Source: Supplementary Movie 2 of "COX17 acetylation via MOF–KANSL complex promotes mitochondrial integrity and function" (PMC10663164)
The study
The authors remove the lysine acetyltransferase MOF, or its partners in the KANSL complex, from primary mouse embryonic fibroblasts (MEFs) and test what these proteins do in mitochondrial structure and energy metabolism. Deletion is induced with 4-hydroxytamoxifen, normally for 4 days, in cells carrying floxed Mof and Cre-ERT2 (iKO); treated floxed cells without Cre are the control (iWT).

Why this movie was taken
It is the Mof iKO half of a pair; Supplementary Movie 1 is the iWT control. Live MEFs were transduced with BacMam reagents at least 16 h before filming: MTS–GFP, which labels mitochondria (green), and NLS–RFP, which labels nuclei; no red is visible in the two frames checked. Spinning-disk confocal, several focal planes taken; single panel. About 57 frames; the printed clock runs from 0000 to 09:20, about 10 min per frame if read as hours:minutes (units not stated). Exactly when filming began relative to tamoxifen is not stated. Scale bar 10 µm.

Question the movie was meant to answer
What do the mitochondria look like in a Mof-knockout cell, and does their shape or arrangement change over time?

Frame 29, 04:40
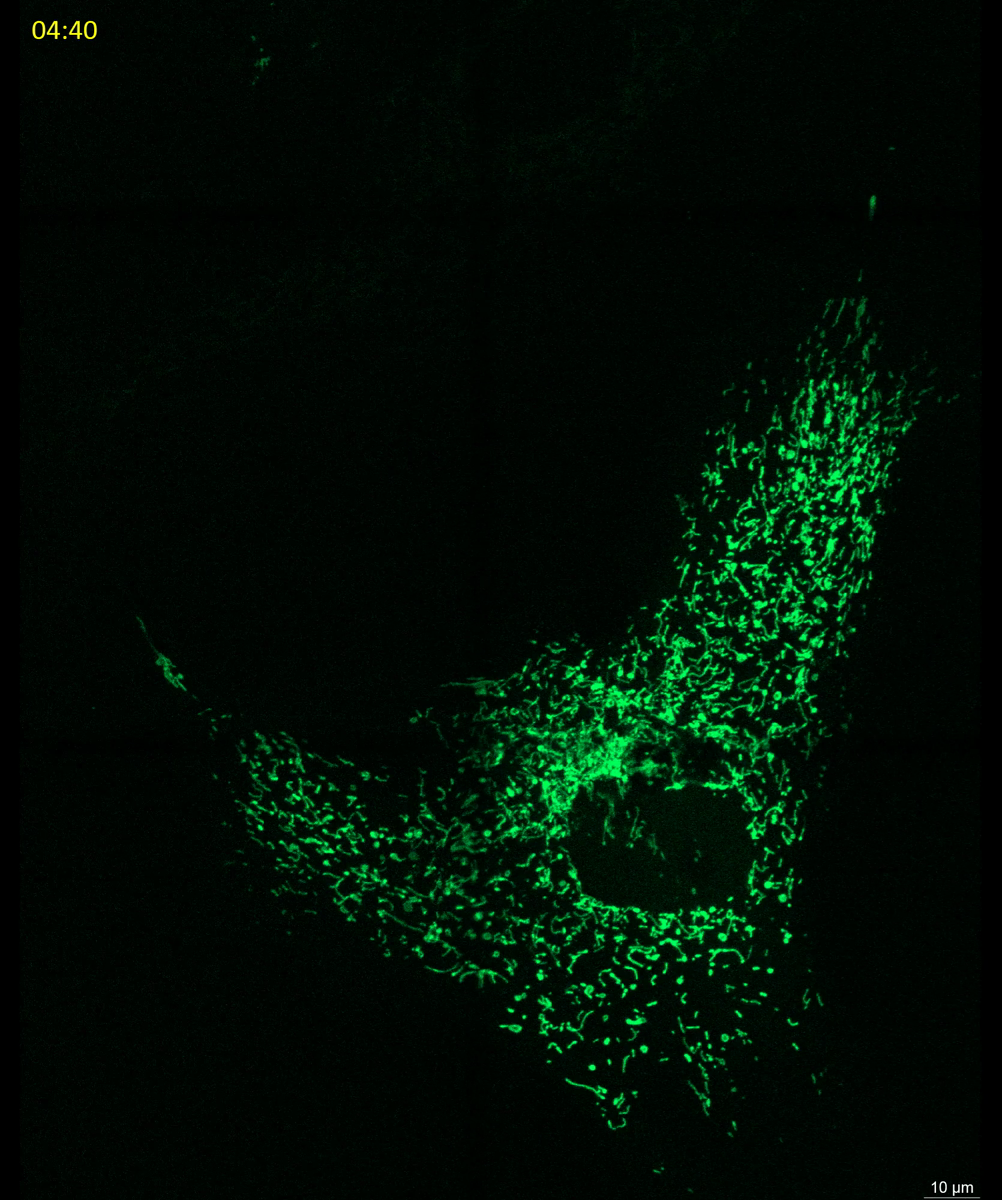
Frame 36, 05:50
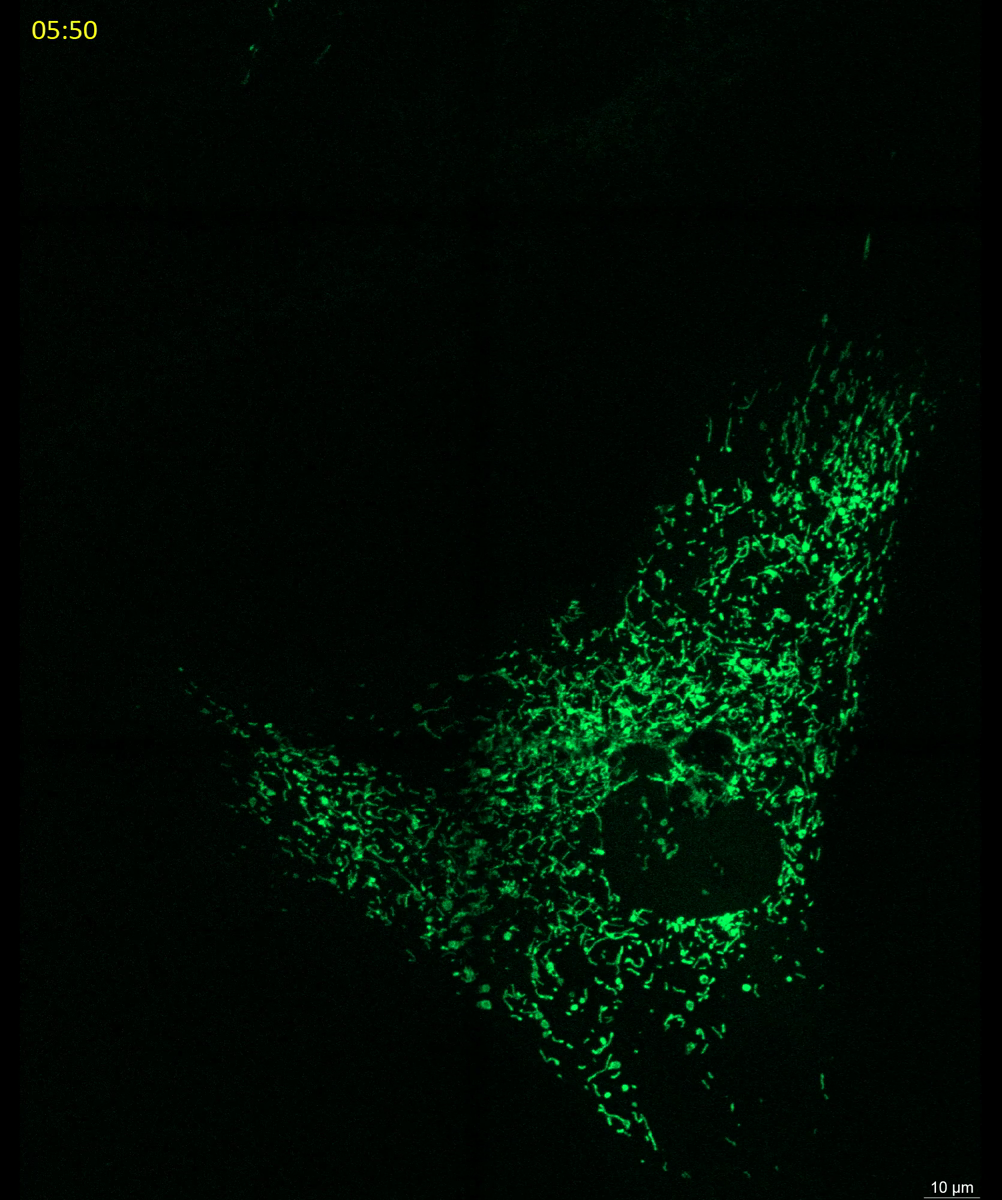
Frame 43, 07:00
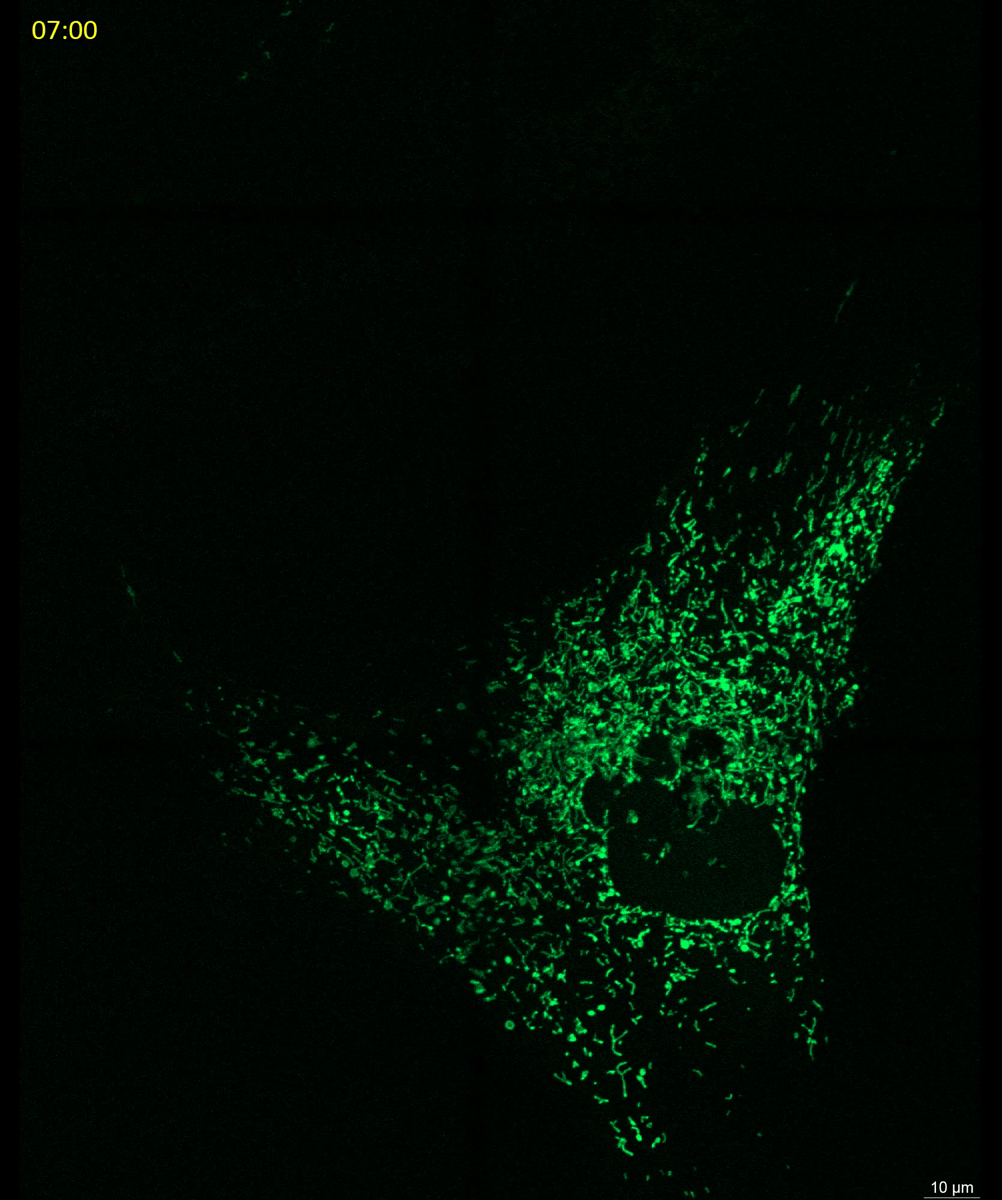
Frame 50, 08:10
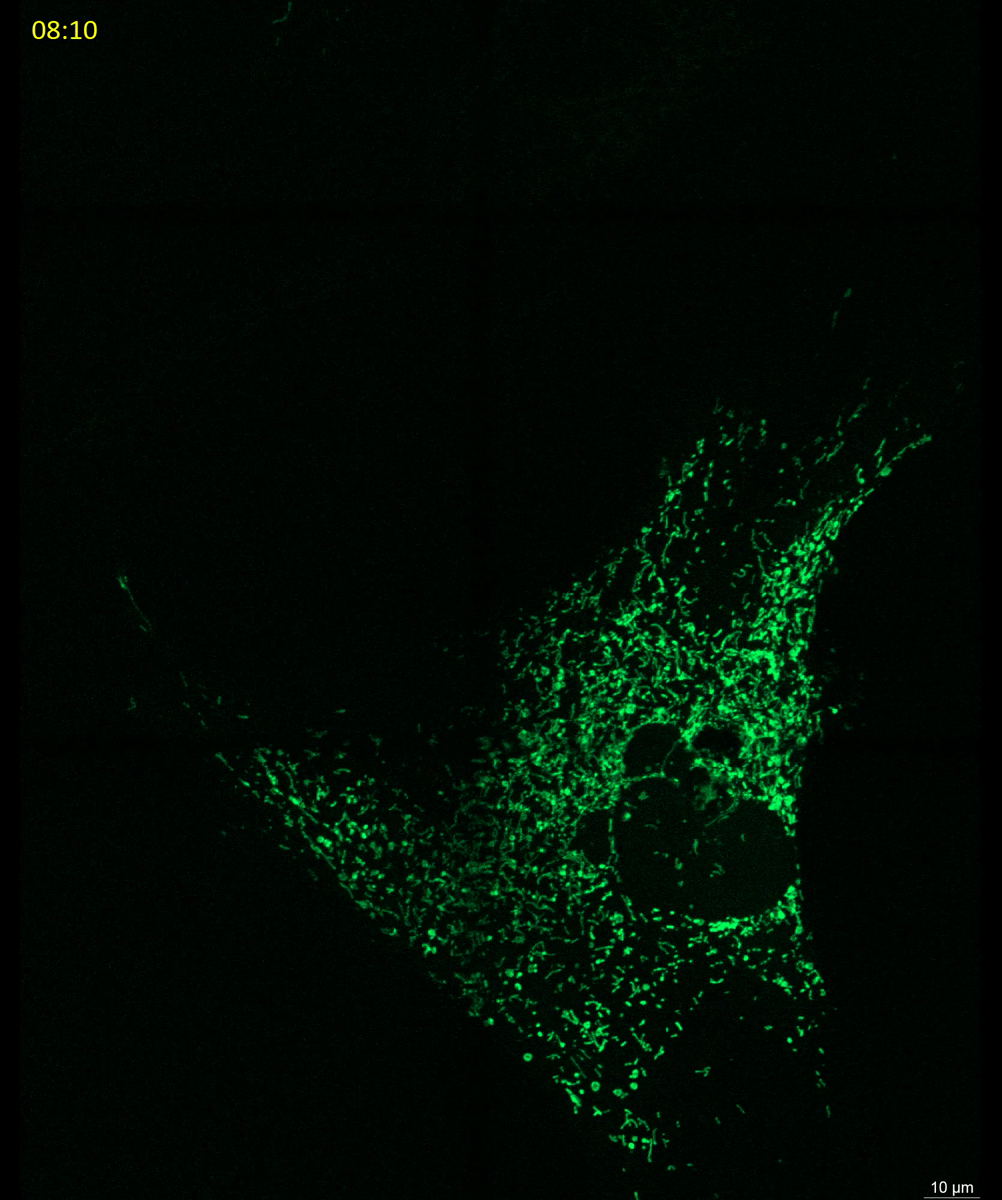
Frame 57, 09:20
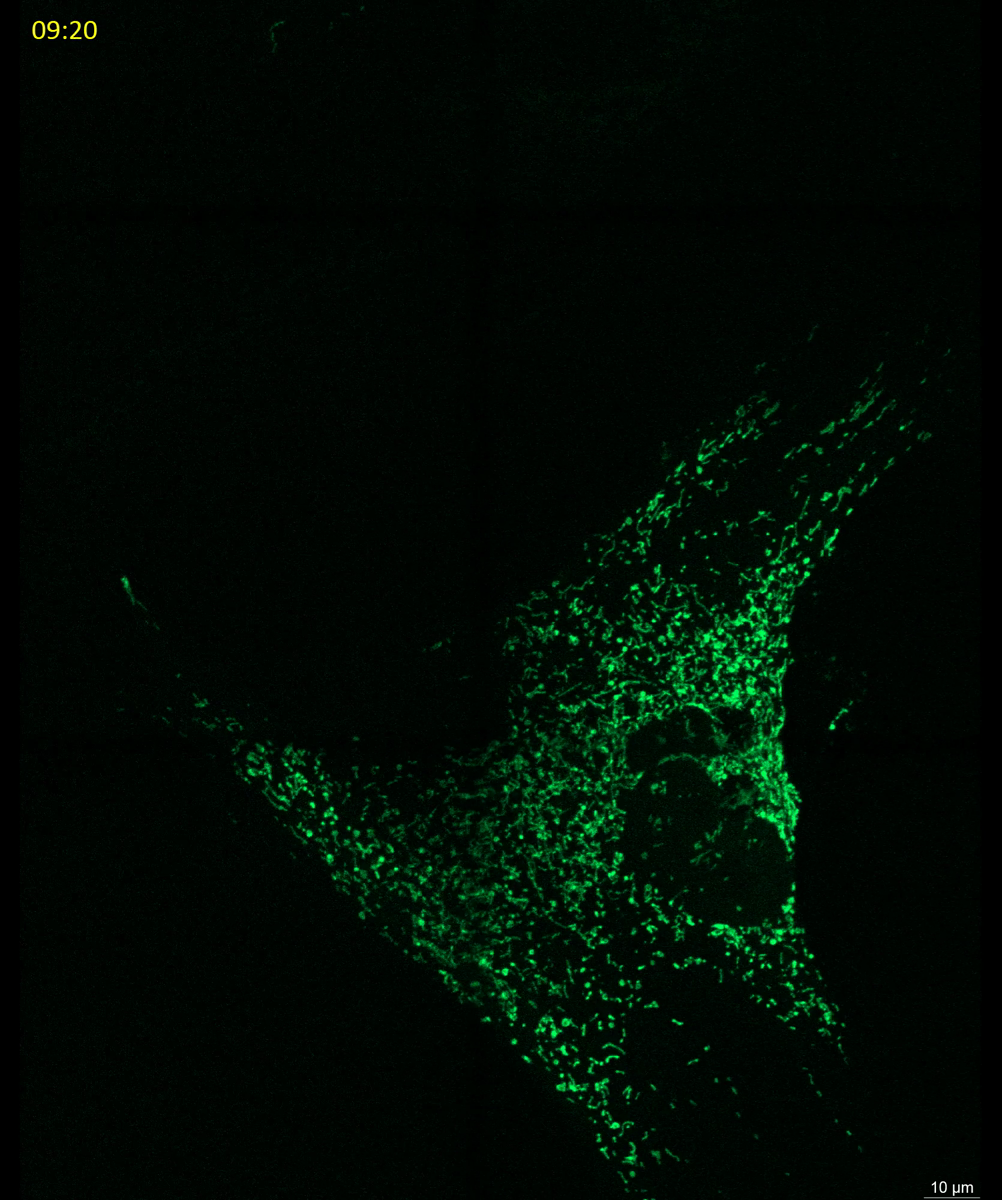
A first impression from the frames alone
A nucleus-like compartment bulges out, looks partitioned off, then reconnects over hours. Frames show: a rounded area free of dense mitochondria appears on the nuclear flank at about 05:40-05:50, enlarges by 08:10, opens to the nucleus near 08:40-08:50, and is crossed by a tubule again at 09:20. It has the same faint haze as the nucleus, unlike the darker void beside it. Inference: this is a nuclear lobe with mitochondria lying in its neck, forming during filming rather than present from the start. Known: the MOF-containing NSL complex is linked to lamin A/C acetylation, so weak lamina is one candidate; cytoskeletal squeezing in a strongly reshaping cell is another. One cell cannot separate them.

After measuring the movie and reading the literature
A smooth nucleus seems to grow a lobe
In one MOF-deficient mouse cell the area that looks like the nucleus changed from a smooth oval to a lobed, notched shape over about four hours, but nothing in the movie labels the nucleus, and one control cell also shows nucleus-like areas divided by mitochondria, so the change cannot be tied to the missing gene.

One event in one iKO cell is described; no nuclear label, z-planes or second iKO movie exists here, so identity and cause are untested directly.

A nucleus excludes mitochondria, so in this mitochondria-only movie it appears as a mitochondria-poor area with even haze. For the first hours that area is a smooth oval (hand-traced solidity 0.99 at frame 10, 0.96 at frame 34). At frame 35 a curved extension appears on the concave flank; from frame 36 it is a rounded lobe with mitochondria across its base. It reaches about 140-190 µm2 at frames 46-49, is openly continuous with the main area at frames 53-54, and is crossed again by a tubule at frames 55-57. By frame 53 the outline is deeply notched (0.86).

It is probably nuclear. Its haze (14.05) is close to the main nucleus (13.65) and above the dark void (10.08) and peripheral cytoplasm (8.45) in 21 of 21 usable frames. Against this, small gaps in dense perinuclear cytoplasm reach 11-16, so the open continuity and outline carry much of the weight. A stitching seam crosses lobe and void alike, and the change at frames 34-36 is local. An automated contour leaked and gave no clean onset.

Two parts of the first reading should be softened. 'Partitioned off, then reconnected' is not shown: the mitochondrial line has gaps and may lie above or below the nucleus. The abrupt appearance may be partly unmasking, as dense mitochondria had covered that flank.

Cause cannot be assigned. The cell edge advances the way the lobe extends; normal nuclei follow moving boundaries and can be indented by centrosomes. MOF loss could help through reduced lamin A/C acetylation, but the one iWT movie shows compartments split by mitochondria, and the paper's iWT cells include apparently divided or lobed nuclei.

The paper uses the movies for mitochondrial fragmentation. It reports the static phenotype: a notched iKO nucleus (Fig. 1e) and abnormal nuclei in about 68% of iKO against 28% of iWT cells (Fig. 4l). Lamin-deficient MEFs also have irregular nuclei. Pronounced progerin lobulation needs division, and none is seen here; that is the only mildly informative point. The 2019 lamin-acetylation paper could not be opened.

Verdict: probably an ordinary kind of nuclear reshaping, caught live; a new case of a known kind, n=1. Labelled nuclei in shape-matched iWT and iKO cells would decide whether MOF matters.

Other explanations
1) Cytoplasmic vacuole or organelle-free cytoplasm: against, lobe 14.05 versus void 10.08 and peripheral gaps 8.45 in 21/21 frames, and it opens into the nucleus. For: small perinuclear gaps reach 11-16, and a void beside it shows such objects exist in this cell. About 8%.
2) Unmasking of a lobe already there: for, abrupt appearance in one 10-min step, a left-side haze patch at f30-34, projection hides what lies under mitochondria, early dense band on that flank. Against: notch deepens in the open between f34 and f53. Contributes to the abruptness; as sole cause about 20%.
3) Separate micronucleus or second nucleus: against, broad continuity at f53-54. Overlap in projection could imitate continuity. About 5%.
4) Tile-stitch, focus or drift artefact: seam crosses the lobe, but differences hold at matched rows and the change is local. About 2%.
5) MOF-specific lamina weakness as a contributor: for, about 68% abnormal nuclei in iKO versus about 28% in iWT in the paper (Fig. 4l, read off the bars). Against as proof: 1 cell, abnormal iWT nuclei, and compartments in the iWT movie. Cannot be tested; rough guess 40%.
6) Ordinary reshaping with moving cell edges plus centrosome indentation: fits the flank advance and known mechanics. Compatible with 5; correlation in one cell only.
7) Division or reformation after mitosis during filming: none seen in 57 frames. A lobe inherited from an earlier division is the same as rival 2.

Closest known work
Nearest opened: PMC10663164 (source, opened passages and figures). Same cells and genotype, static blebs and micronuclei counted. Left as new: only the time course of one presumed lobe in one cell.
PMC8730821 (opened, passages): nuclei of normal cells follow moving cell boundaries; centrosomes can indent nuclei into kidney shapes. Could explain this event without MOF loss.
PMC10910297 (opened, passages): lamin A, C or A/C loss in MEFs raises circular deviation (WT about 0.06); fixed snapshots.
PMC12484798 (opened, passages): TAF4A loss lowers Kansl2 and lamin acetylation, with blebs, micronuclei and softer nuclei in muscle stem cells; no lobe dynamics in the passages read.
PMC13327547 (opened, passages): progerin cells become strongly lobulated after mitosis, arrested cells show only a modest increase in misshapen nuclei; here no division is seen.
PMC11212868 (opened, passages): microtubule forces damage lamin-deficient cardiomyocyte nuclei; different cell and damage.
PMC12863304 and PMC10497821 (abstract openings only): interphase nuclear aberrations with paclitaxel; neuronal nuclei infold within 10 min and reverse.
Karoutas et al. 2019 (NSL complex, lamin A/C acetylation): not found in the open collection, not opened; known only through citations; may contain live nuclei.

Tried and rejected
Automated nuclear contour: leaked into cytoplasm, solidity 0.73-0.94 already in f17-33, so it neither supports nor dates the onset. First component table mixed merged regions and revealed small cytoplasm gaps with nucleus-like haze; replaced by a fixed window with void and peripheral samples, but densely packed perinuclear gaps were not matched as a control. Red channel as NLS-RFP: no usable signal. Steady lobe growth: rejected, area fluctuates. 'Partitioned off then reconnected': not shown, the line has gaps and is probably a projection. Control as clean negative: rejected; iWT frames 1-5 upper-left compartment 12.5-13.8, main 13.5-14.2, cytoplasm 10.0-11.5, small top compartment 19.8-21.6. The control is cut by a seam late on and more crowded, so absence of a new lobe there is weak evidence. Whole-cell area 19,100-19,400 µm2 near f33-37, about 17,500 by f46; coincidence only, n=1.

